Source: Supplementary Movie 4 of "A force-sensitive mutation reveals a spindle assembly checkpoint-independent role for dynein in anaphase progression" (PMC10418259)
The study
The authors use gene editing to make single amino-acid changes in the Drosophila Dynein heavy chain and test what each does in the living animal. One of them, S3372C, lies in the domain that binds microtubules.

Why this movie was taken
It is part of the examination of dynein's work at kinetochores during the early nuclear divisions of the embryo. Rod belongs to a protein complex that links spindle checkpoint proteins to dynein at kinetochores. Live preblastoderm embryos carry GFP-Rod, shown in grey; brighter means more Rod. No other structure is labelled. After an opening title card, the left panel is a control embryo and the right panel an embryo from an S3372C mutant mother. Each is a single focal plane from a spinning disk confocal microscope, 0.5 frames per second (one every 2 s), with a min:s clock in each panel; the last frame reads 02:42. Scale bar 20 µm according to the legend.

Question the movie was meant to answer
Where is GFP-Rod, how does it move over time, and does this differ between control and S3372C embryos?

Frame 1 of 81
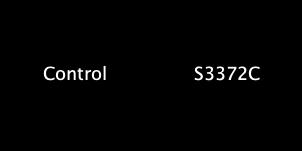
The early Drosophila embryo is a syncytium, in which nuclei share one cytoplasm and divide nearly synchronously every several minutes, running on proteins and mRNA loaded by the mother. That is why the mother's genotype matters here: an embryo from an S3372C mother builds its spindles with mutant Dynein heavy chain. Rod, with Zw10 and Zwilch, forms the RZZ complex, which assembles on the outer kinetochore in mitosis and, through Spindly, recruits dynein and dynactin; it also helps hold Mad1–Mad2 there. From other work, once microtubules attach, dynein walks toward their minus ends and carries RZZ and checkpoint proteins off the kinetochores along the spindle toward the poles. This "stripping" helps silence the checkpoint and permit anaphase, while newly recruited Rod can replace what leaves.

GFP-Rod therefore reports both kinetochore loading and dynein-driven removal. The serine-to-cysteine change lies in dynein's microtubule-binding domain, so it could alter the motor's grip or stepping, and with it Rod's export, residence at kinetochores or the timing of mitosis.

The system's state cannot yet be read: this frame is only the title card naming control and S3372C, with no embryo, Rod signal or mitotic stage shown.

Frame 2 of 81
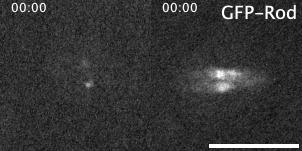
The S3372C embryo is already in mitosis, with Rod loaded on kinetochores and spread along the spindle. GFP-Rod is concentrated in a few clusters near the middle, where the chromosomes probably lie, and a fainter haze tapers away on both sides to outline a spindle roughly 17-20 µm long by the legend's scale. Cycle-12 spindles are about 10 µm (PMC3080273), so this is an unusually long spindle or the bar really stands for 10 µm; if so, every length and speed here halves. Rod along the spindle fits dynein carrying it off attached kinetochores toward the poles, so the mutant motor may keep some transport ability. A still image cannot separate moving Rod from Rod stalled on, or simply bound to, spindle microtubules.

The control shows only one small spot and a fainter one about 5 µm away, with no spindle outline. These could be the first kinetochores to recruit Rod as mitosis begins, or a few kinetochores clipped by the focal plane. The two embryos may therefore be at different stages despite both clocks reading 00:00, and the brightness gap cannot yet be credited to the mutation.

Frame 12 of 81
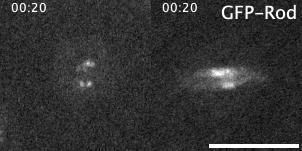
The control nucleus is probably entering mitosis and loading Rod onto its kinetochores. Its one clear spot and faint companion have become two groups of brighter spots, the lower one now a resolved pair, with a very faint rounded haze around them. Rod probably gains access to kinetochores as the nuclear envelope becomes permeable, and binds within seconds. The spots also shift by about a micrometre, so kinetochores moving into the focal plane could account for part of the gain. No Rod-marked spindle has formed yet, so this supports the earlier suspicion that the control is at an earlier stage.

The S3372C spindle stays in a near-steady state: Rod remains in two mid-spindle clusters, changing slightly in shape, with the haze still reaching toward both poles. The kinetochores do not separate, so there is no anaphase. Persistent Rod could mean that recruitment balances export or that Rod is poorly cleared, but 20 seconds is within an ordinary prometaphase or metaphase and does not yet show a delay.

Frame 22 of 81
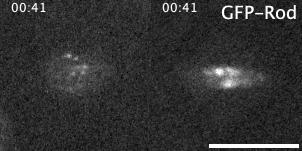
The control nucleus is now probably in prometaphase, with its chromosomes being captured by microtubules. Several more Rod-marked kinetochores came into view by about 00:30, scattered over several micrometres. One pair, probably sister kinetochores, then swung from across the long axis of the haze to nearly along it within about 5 s, and moved slightly apart. That is how sisters behave when microtubules from opposite poles catch and pull them, although two unrelated kinetochores drifting through focus could look similar.

By 00:41 the control kinetochores have dimmed, while Rod haze has spread into a broad oval about 15 µm long, the first hint of a Rod-marked spindle. Dynein may have begun carrying Rod off attached kinetochores, but I see no particles travelling poleward, and loss of focus could also dim the spots.

The S3372C embryo keeps its two bright mid-spindle clusters, with small rearrangements but no sister separation. Its kinetochores still hold far more Rod than the control's, but the stage difference prevents calling this retention.

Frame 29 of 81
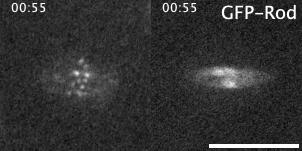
The control chromosomes probably finish attaching to both poles, as paired kinetochores settle across the middle of the lengthening spindle. By 00:55 about ten Rod spots lie in this band, some in pairs along the spindle axis, as expected of sisters pulled toward opposite poles. The brightest pair, at most 2.5 µm apart, is probably under tension rather than in anaphase, since the other spots stay central. The kinetochores at the edge of the plate do not truly move inward: the whole control nucleus shifts by just over 1 µm in this single frame, so that is stage or embryo movement, not congression.

The control's dimming at 00:41 reversed within 2 s, so it was focus rather than Rod removal. Better evidence for export is the short Rod streaks running poleward from several kinetochores between 00:43 and 00:53, with haze now about 16 µm long and brighter than at 00:41. They fit dynein carrying Rod along kinetochore fibres, though individual cargoes are unresolved.

The S3372C spindle keeps its two clusters and shows no anaphase. Its brighter cluster loses about a fifth of its peak Rod from 00:37, while haze beside the plate rises slightly toward one pole and total Rod stays the same. Some Rod may therefore be passing from kinetochores to fibres, though a change of focus could look similar.

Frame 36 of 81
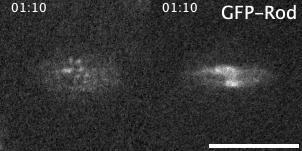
The control spindle is probably at or near metaphase, with Rod being carried off at least one kinetochore. From 00:57 to 00:59 several Rod spots form two facing columns about 2 µm apart, as expected of sisters pulled toward opposite poles. They do not move farther apart by 01:10, so cohesion apparently still holds. Meanwhile Rod at an outer kinetochore draws out into a streak at 00:59, and by 01:01 a small Rod patch lies about 3 µm farther poleward, while its paired spots remain in place. If this is one patch, it moved at roughly 0.8 µm/s by the legend's scale, fast enough for a motor such as dynein, though it is followed for only three frames. The spots fade only modestly, most clearly at the lower edge of the plate, and the haze does not brighten in exchange, so spindle tilt or focal drift may explain that fading.

The S3372C kinetochores remain Rod-rich, in two clusters that sharpen slightly without separating. A thin Rod extension toward one pole suggests Rod still reaches the spindle fibres. The mutant keeps more Rod in its clusters than the control does at its metaphase plate, but its start of mitosis was not recorded, and a higher steady load is not by itself a failure to export.

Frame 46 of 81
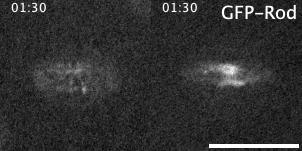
The control spindle appears to hold in metaphase, its sister kinetochores under tension but still joined. Facing Rod spots, about 2 µm apart along the spindle axis, recur from 01:14 to 01:26 without steadily separating. A wider lower pair at 01:30, about 3 µm apart, is too isolated to call anaphase. Rod spots returned at the lower edge of the plate, so their earlier fading was at least partly loss of focus, not export. The remaining kinetochore signal is weak against the spindle haze. By 01:30 part of the upper plate shows a thin Rod line along the axis, consistent with dynein drawing Rod onto kinetochore fibres, though no cargo is seen moving.

The S3372C kinetochores stay heavily loaded: the upper cluster becomes more compact while the lower one stretches along the axis, but no sisters part. Rod has now persisted there for 90 s, while the control progressed from a few spots to a metaphase-like plate. This fits a mitotic delay, but persistence alone does not show that Rod is poorly cleared, since Rod also lies along the mutant's fibres.

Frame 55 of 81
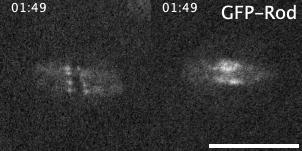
The control spindle still appears to be in metaphase, with sister kinetochores now well aligned under tension and possibly close to anaphase. Its Rod spots resolve into two facing columns, about 2 µm apart at one edge of the plate and 3.5 µm at the other. The wider pairs have opened by only about 0.5 µm since 01:36, too little to show that cohesion has been lost. By 01:49 Rod lines run roughly 6-8 µm poleward from kinetochores at opposite edges, as expected of dynein carrying Rod along kinetochore fibres. The spots are clearer than at 01:30, so their weakness then was not lasting Rod loss; refocusing or new recruitment could explain the recovery.

The S3372C kinetochores remain unseparated and Rod-rich. The upper cluster spreads along the axis until 01:43, then tightens again, with no net progress. Both clusters extend 5-6 µm along the axis, beyond a typical sister spacing, so Rod may be held on nearby fibres too, or the chromosomes may be poorly aligned.

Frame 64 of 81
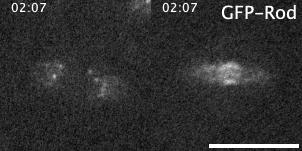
The control nucleus has entered anaphase: its sister kinetochores have lost cohesion and are moving to opposite poles. The facing Rod columns, 2-3.5 µm apart at 01:49, part steadily from about 01:53 and reach roughly 6.5-11 µm by 02:07, about 0.2 µm/s per set. That is twice the 0.11 µm/s reported for cycle-12 embryos (PMC3080273), another sign that the true scale may be half the legend's. The ends of the spindle haze shift little, so most of this is probably kinetochores moving poleward along shortening fibres. One trails behind its set. Rod persists on the separating kinetochores, though more weakly, so anaphase did not require its complete removal; the long poleward Rod lines fade as the kinetochores approach the poles.

The S3372C chromosomes show no anaphase. Their Rod sharpens into compact foci until about 02:01, then spreads into arcs around a dimmer centre; a focus change could explain this. The control went from its first few Rod spots to anaphase in under two minutes, while the mutant, already loaded at 00:00, is still unseparated. That strengthens the case for a mitotic delay. Whether the checkpoint maintains it is open: checkpoint activity is not measured here, and dynein could also be needed for anaphase in another way.

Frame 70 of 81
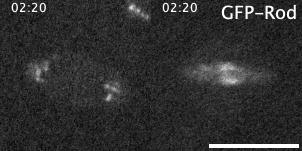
The control chromosomes continue through anaphase, probably late anaphase A with some spindle elongation. The two kinetochore sets move from about 11 to 16-17 µm apart by 02:20, still roughly 0.2 µm/s each. The trailing kinetochore also moves poleward, then fades from view, so it either caught up or left focus.

The kinetochores now hold more concentrated Rod, brightening into compact spots as the surrounding haze thins; the weakening noted at 02:07 was therefore not progressive loss. Other Drosophila work shows RZZ returning from kinetochore fibres to kinetochores at anaphase. Renewed binding or reduced export would fit here, though clustering and refocusing could contribute. A row of Rod spots from a neighbouring control nucleus brightens at the field's edge, probably kinetochores in a similar division.

The S3372C chromosomes remain unseparated: their two clusters lie across the spindle axis, not as sister sets moving poleward. Rod still reaches the spindle, so its transport is probably not abolished, while mitotic exit remains delayed.

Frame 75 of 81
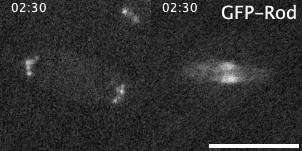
The control spindle is probably now elongating (anaphase B), carrying its sister chromosomes farther apart. The two kinetochore sets move from about 17 to 20-21 µm apart in 10 s, still near 0.2 µm/s each. This exceeds the roughly 18 µm haze seen earlier, so shortening kinetochore fibres alone is unlikely to explain it. Each set gathers into a short row of Rod spots across its path, while the haze on its poleward side disappears by about 02:24. Rod has therefore left or returned from the shortened fibres but remains on kinetochores. One arm of a set trails toward the midzone, probably lagging kinetochores.

The neighbouring control row shifts nearly 2 µm at a similar speed, supporting the idea that it is also in anaphase.

The S3372C clusters stay about 3 µm apart across the spindle axis, tightening from arcs into compact foci without sister separation. Their Rod has persisted for 150 s, extending the apparent delay.

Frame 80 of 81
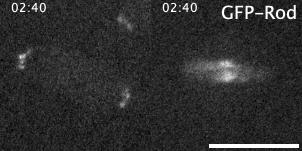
The control nucleus is probably in late anaphase B, with the elongating spindle still driving its sister chromosomes apart. The two kinetochore sets go from about 21 to 24 µm apart in 10 s, or roughly 0.17 µm/s each, slightly slower than before. Both sets move as compact rows, and the trailing arm travels with its set without catching up. Rod dims on one set and on the neighbouring nucleus's row, which also keeps moving. This could be the start of Rod release as kinetochores disassemble late in mitosis, but leaving the focal plane would look the same.

The S3372C chromosomes still do not separate: two Rod-rich clusters remain about 3 µm apart across the spindle axis, with Rod haze toward both poles. After 160 s, this outlasts the control's roughly 110 s from first recorded spots to anaphase. Rod is on mutant spindle fibres as well as kinetochores, so a complete block to export is unlikely. Slower clearance, continued recruitment at a stalled metaphase, or a separate need for dynein in anaphase would all leave kinetochores loaded. One embryo of each genotype cannot show whether retained Rod causes the delay or merely accompanies it.

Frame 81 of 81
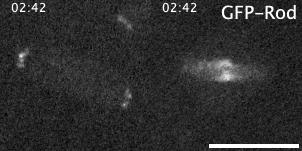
The two nuclei end the recording in different mitotic states. The control is in late anaphase, with its sister kinetochore sets about 25 µm apart by the legend's scale and still carrying Rod, while the S3372C spindle remains in a metaphase-like state. Its two Rod-rich clusters blur slightly toward each other in these 2 s, no more than earlier focus-scale fluctuations, and no sisters part.

Rod lies on mutant spindle fibres as well as kinetochores, and faint texture in that haze tends to drift poleward over the recording, clearly on one side and weakly on the other. S3372C therefore probably does not abolish dynein's loading or transport of Rod. A motor that binds or steps poorly could still clear checkpoint proteins too slowly, or faulty attachments could keep recruiting Rod. A third possibility is that dynein does something else that anaphase needs, with Rod staying because metaphase persists. Normal syncytial divisions do not need the checkpoint (PMC6027351), although it can act when attachment fails. The control's Rod-positive anaphase kinetochores show that Rod's presence alone does not prevent separation. This movie ends before the mutant exits, but other S3372C embryos in the study's companion movies stay without anaphase for about 4.5-11 min, so a lasting arrest is more likely than a brief delay.

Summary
In the syncytial embryo, Rod loads onto mitotic kinetochores, from which dynein is thought to carry it poleward along microtubules, helping to silence the checkpoint. The control nucleus starts with one or two Rod spots at 00:00, probably as mitosis begins. More kinetochores appear by 00:30, while Rod spreads over the spindle. Facing kinetochores about 2 µm apart indicate metaphase from roughly 00:57, and Rod lines extend poleward by 01:49. Sisters separate from about 01:53, reaching roughly 16 µm by 02:20 and 25 µm by 02:42, so spindle elongation probably adds to poleward movement. Rod remains on anaphase kinetochores as the spindle haze thins. The S3372C nucleus is already Rod-rich at 00:00. Its two mid-spindle clusters change shape, and Rod marks the spindle toward both poles, but no sisters separate by 02:42. It therefore stays metaphase-like longer than the control takes from first recorded spots to anaphase. Lengths use the legend's 20 µm bar; published spindle length and chromosome speed (PMC3080273) suggest that true values may be about half.

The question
The movie answers partly. In both embryos Rod sits on kinetochores and along the spindle. In the control, Rod goes from sparse spots (frame 2) to spots plus spindle haze and poleward lines (frames 29-55), and one patch appears to leave a kinetochore poleward (frames 30-32); Rod then moves apart with sister kinetochores (frames 64-81). In S3372C, Rod stays concentrated mid-spindle with haze toward both poles, without separation (frames 2-81). The difference in mitotic progress is clear for these two nuclei, and companion movies show S3372C embryos without anaphase for 4.5-11 min. Impaired export is not shown: the mutant haze has a weak poleward drift, which argues against complete loss of transport, but no mutant cargo can be followed and speeds cannot be compared. Starting stages differ, focus varies, and spindle Rod could also bind microtubules independently of dynein.

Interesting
1. Control kinetochores keep Rod through anaphase, with compact spots brightening by about half from 02:03 to 02:22. Reduced export or renewed binding could explain this. Persistence is clear; real gain is uncertain because of clustering and focus. Photobleaching kinetochore Rod at anaphase onset, with focal stacks, would test for rebinding.

2. The S3372C spindle is narrow and tapered, whereas the control's is broader and blunter (01:30). In companion movies one S3372C spindle tapers with centrosomes at both ends, while another is barrel-shaped with asters lying away from its poles. Pole focusing therefore seems variable rather than intact, and this one plane of Rod cannot settle it. Imaging tubulin and centrosomes in stage-matched volumes would.

3. S3372C may block anaphase without blocking Rod export. Its Rod clusters spread and tighten, and from about 02:13 the haze is stronger toward one pole, so transport may continue unevenly; tilt or focus could also do this. In another S3372C embryo kinetochores form two facing columns, as if sisters were attached to opposite poles. Knocking down Spindly also arrests early embryos in metaphase (PMC6027351), while embryos without Mad2 divide normally, so removing Mad2 from S3372C embryos would show whether the block requires the checkpoint.

